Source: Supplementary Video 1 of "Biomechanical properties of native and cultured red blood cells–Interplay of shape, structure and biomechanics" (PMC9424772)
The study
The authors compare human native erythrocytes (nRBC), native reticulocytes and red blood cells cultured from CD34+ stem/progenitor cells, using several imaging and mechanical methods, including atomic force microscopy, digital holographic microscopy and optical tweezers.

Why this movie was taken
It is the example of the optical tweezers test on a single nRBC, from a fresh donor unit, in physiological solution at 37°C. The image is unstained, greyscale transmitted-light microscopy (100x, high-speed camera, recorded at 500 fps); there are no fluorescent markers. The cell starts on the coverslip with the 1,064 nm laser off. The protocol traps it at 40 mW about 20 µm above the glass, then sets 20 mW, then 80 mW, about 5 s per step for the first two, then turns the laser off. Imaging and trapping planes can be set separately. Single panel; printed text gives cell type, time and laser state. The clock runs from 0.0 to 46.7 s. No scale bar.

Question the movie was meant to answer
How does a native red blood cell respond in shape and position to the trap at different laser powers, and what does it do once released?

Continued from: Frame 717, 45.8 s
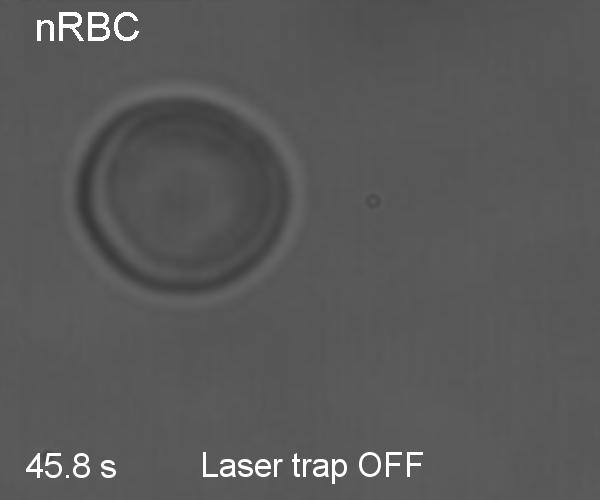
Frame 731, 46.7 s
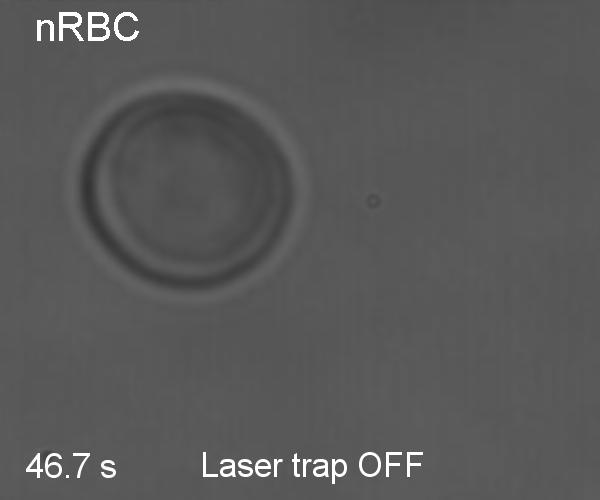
The released erythrocyte holds its smooth, nearly face-on disc and only jitters and rocks slightly, so the recovery is essentially over. It shifts by about a twentieth of its diameter by 46.0 s, rebounds slightly further by 46.1 s, and ends almost where it began, still about 1.1 times as long as wide. The rim looks almost even at 46.0 s, then one side turns broad and diffuse again. A tilt of a few degrees would explain this. Thermal motion could cause such a small rocking, but the quick rebound suggests a flow or stage disturbance. If the cell itself is moving, it is not firmly attached.

The sequence fits a reversible response: capture and partial folding at 40 mW, a slight loosening at 20 mW, tighter folding at 80 mW, then a return to a smooth disc without lasting gross deformation. Most of the long delay after release was probably reorientation, not slow elastic recoil of the spectrin network. Faint rings still obscure the dimple, so a complete return to the biconcave form remains likely but unproven.

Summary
A mature erythrocyte is a concentrated haemoglobin solution inside a membrane with excess area, supported by an elastic spectrin network. Haemoglobin's high refractive index lets the laser pull on the cell; bending and shear elasticity oppose folding. The cell began as a loose, face-on disc. The 40 mW trap came on at about 5.1 s, but capture was visible only at 6.8–6.9 s, when the cell jumped sideways and turned steeply. By 7.7 s it held a creased, probably partly folded shape. At 20 mW (from 11.7 s) it stayed trapped, loosened slightly by 12.8 s and rotated by about 30° until 15.9 s. After the step to 80 mW at 16.9 s it refolded within about 0.3 s and stayed compact and tightly creased until 21.4 s. It began to unfold at about 21.6 s, before the laser-off label at 23.2 s. By 23.9 s it was slimmer, without the tight creases, and nearly as long as its resting diameter. It then rocked side-on, rolled toward face-on in steps from about 32.5 s, and ended at 46.7 s as a smooth, nearly round disc.

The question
The movie answers this partly. Trapping turns the cell from face-on and probably folds it within about 0.8 s (6.9–7.7 s), matching the 0.5–1 s reported for native red cells in a similar trap [PMC7998599]. At 20 mW it remains held and elongated, only slightly looser (12.8–16.8 s); at 80 mW it is more tightly folded (17.2–21.4 s). After it lets go it lengthens to about its resting diameter over a few seconds (21.6–26 s), drifts, turns and regains a nearly face-on, smooth outline by about 40 s, so gross deformation appears reversible. Exact recovery time is unclear because tilt and shape change are mixed in one projection, and unfolding began before the off label. Refocusing and probable stage movement obscure height, landing and the final dimple. One cell and one power sequence cannot establish a general power-response relationship.

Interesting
First, the tight 80 mW fold broke up from 21.6 s while the trap was marked on. The cell moved off its held position and its jitter rose to the free-cell level, with nothing abrupt at the label itself. I favour loss of the trap before the label changed, by slipping or because the label lags; which one is not shown, and slow yielding remains possible. Logged laser power, plus three-dimensional phase imaging, would test this.

Second, halving the power opened the fold only slightly. In a similar setup 20–30 mW always buckled native cells and 15 mW still folded about 60% [PMC7998599], so 20 mW may simply lie above the folding threshold; hysteresis is the alternative. Powers may not compare directly between setups, and rotation also changed the view. Stepping power up and down in many cells, with and without spectrin cross-linking, would test it.

Third, a bent pale band was seen at 35.6 s and again from about 40.2 to 42.9 s, long after release. It could be a tilted dimple or a lingering cup-like bend; I favour tilt, with moderate confidence. Holographic tomography with membrane-bound beads would separate these and show whether the dimple reforms at its original site.

